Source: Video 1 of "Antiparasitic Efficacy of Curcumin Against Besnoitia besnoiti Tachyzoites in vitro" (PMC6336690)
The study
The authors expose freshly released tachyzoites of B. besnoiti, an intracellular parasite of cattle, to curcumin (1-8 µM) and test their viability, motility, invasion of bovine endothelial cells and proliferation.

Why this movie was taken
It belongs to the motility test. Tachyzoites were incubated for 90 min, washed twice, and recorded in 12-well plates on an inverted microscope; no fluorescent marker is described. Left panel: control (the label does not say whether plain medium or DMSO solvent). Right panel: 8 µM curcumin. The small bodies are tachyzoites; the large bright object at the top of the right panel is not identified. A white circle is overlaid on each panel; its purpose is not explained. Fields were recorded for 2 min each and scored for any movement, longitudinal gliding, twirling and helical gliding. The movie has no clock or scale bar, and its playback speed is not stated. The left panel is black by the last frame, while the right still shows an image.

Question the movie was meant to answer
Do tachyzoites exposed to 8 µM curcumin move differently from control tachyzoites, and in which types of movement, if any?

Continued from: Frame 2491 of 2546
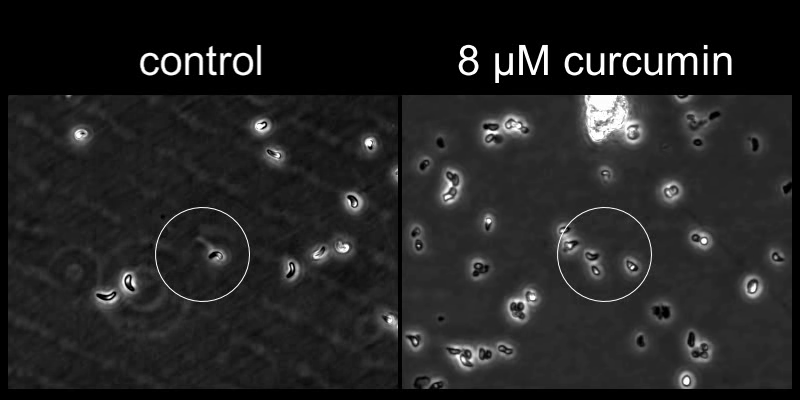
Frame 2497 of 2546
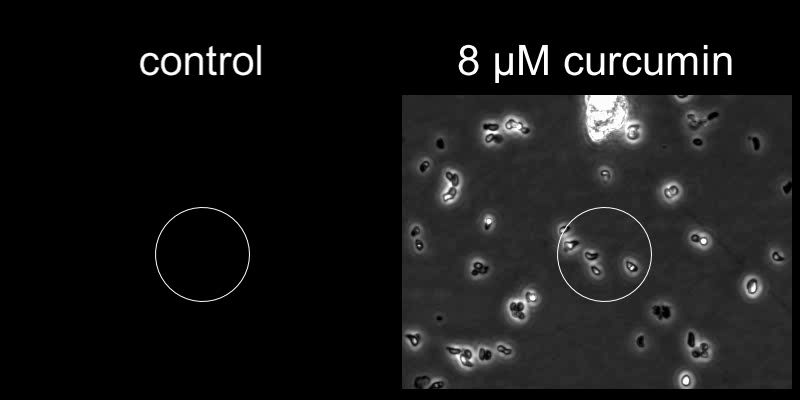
The curcumin-exposed tachyzoites essentially hold position and posture over these few frames. The circled cells stay in place, the cell below the large bright object does not lift again, and the clumps remain together; the right-hand circled cell changes its outline only slightly, as a small tilt would produce. Such brief stillness fits a pause between bouts of weak motor activity as well as a motor that is idle or impaired, so it adds no evidence for a drug effect.

The control tachyzoites can no longer be followed, because their footage ends and the panel goes black; this says nothing about their fate. Any later movement under curcumin will have no matched control.

The unequal clip lengths also leave it uncertain whether the two panels play at the same rate. The similar slow jitter of ordinary cells in both suggests that the rates are close, but does not prove it. The circled control cell's bouts of probable gliding remain the main difference, with no clear twirling in either group and no gliding seen under curcumin.

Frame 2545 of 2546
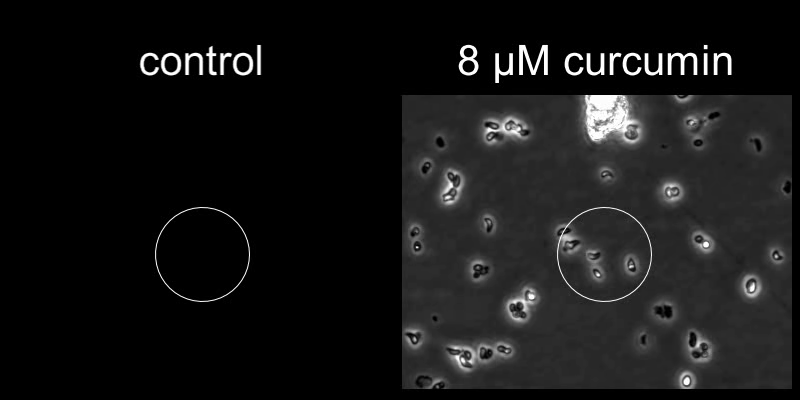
The curcumin-exposed tachyzoites resume slow settling, tilting and turning, so their stillness in the last note was a pause. The cell left of the circle lowers its bright end and lies out as a crescent, the cell below the large bright object opens from a hook into a transverse arch, and the right-hand circled cell swings from oblique to steep. None travels or spins, and most clumps barely change. Weak myosin torque at a partial attachment could do this, as could gravity and Brownian rotation. A uniformly dark cell below and right of the circle also narrows, probably by rolling. It showed a paler centre a little earlier, so its darkness at least partly reflects posture and is weak evidence of damage; passive motion alone would suffice for the roll.

With no control left to compare, the movie ends with non-gliding movement under curcumin. The one clear contrast, the circled control cell's bouts of probable gliding, comes from a single cell in a single field. An effect on longitudinal gliding, helical gliding or twirling needs the authors' counts across fields.

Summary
In related apicomplexans, calcium-triggered adhesin secretion and myosin A acting on actin beneath the plasma membrane drive gliding. Here one *Besnoitia* tachyzoite, the circled control cell, probably glided in bouts while most others turned near their places. It went through two rounds of half-roll, lift and flip (frames 1-320), covering nearly three body lengths of path. It then turned about 330 degrees counterclockwise with its crescent flat, slowly at first and then travelling (about 340-880), and returned to the roll, lift and flip (about 890-1180), finally without gaining ground. These match helical and circular gliding as described in Toxoplasma (PMC3906025). After about 1200 it moved no more than its neighbours. The cell to its right completed one rapid cycle by 1663 with little advance.

Curcumin-exposed tachyzoites also tilted, turned and drifted, and one lifted quickly by 2419. Many stayed clumped. Comparison ends just after 2491, when the control footage stops; curcumin-exposed cells were still changing posture at 2545.

Apart from the circled cell, single cells in the two groups shifted alike, typically about an eighth of a body length per 100 frames, in no consistent direction. Such drift can add up: the uppermost control cell ended more than a body length from its start. Times are frame numbers because playback speed is unknown.

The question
Partly. Both groups show "any movement", so 8 µM curcumin did not abolish visible motion, although passive motion may explain much of it. Only the control shows probable helical gliding (1-320 and 865-973) and a probable tight circular glide (547-865). Over 100 frames the circled cell moved up to about one body length; no other tracked cell in either group reached half of that. I saw no clear twirl in either group: end-on cells swung through less than a full turn. The movie is therefore consistent with loss of gliding under curcumin, but it cannot show it. One gliding cell in one control field, more clumping under curcumin, unverified playback rates and an unspecified control prevent a firm drug effect; the authors' counts are needed.

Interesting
1. The circled control cell travels several body lengths yet ends within about one body length of its start. Circular gliding and repeated flips bring a cell back by themselves, while a local tether or poor traction could add to this. Confidence that the motion was motor-driven is moderate to high, because its direction persisted far more than that of any neighbour; confidence in a tether is low. Tracking many cells on adhesive and non-adhesive surfaces, with actin-inhibited and fixed parasites as controls, would separate these.

2. A faint arc about as long as a tachyzoite lies near the circled cell's starting place from the first frame, and does not move or fade. It may be membrane and adhesin shed before recording began, as in apicomplexan trails, or a background-subtraction ghost. Confidence that it is biological is low. Raw footage and surface-antigen staining would decide.

3. Curcumin-exposed tachyzoites are more often clumped, and some look uniformly dark. Curcumin could alter their surface or damage them, but cell density, washing or incomplete dispersal after egress could also cause clumping, and at least one cell changed between pale-centred and dark as its posture changed. I am fairly sure of the clumping, not of its cause. Density-matched, blinded clump counts with a solvent control, plus a membrane-integrity dye during imaging, would test it.

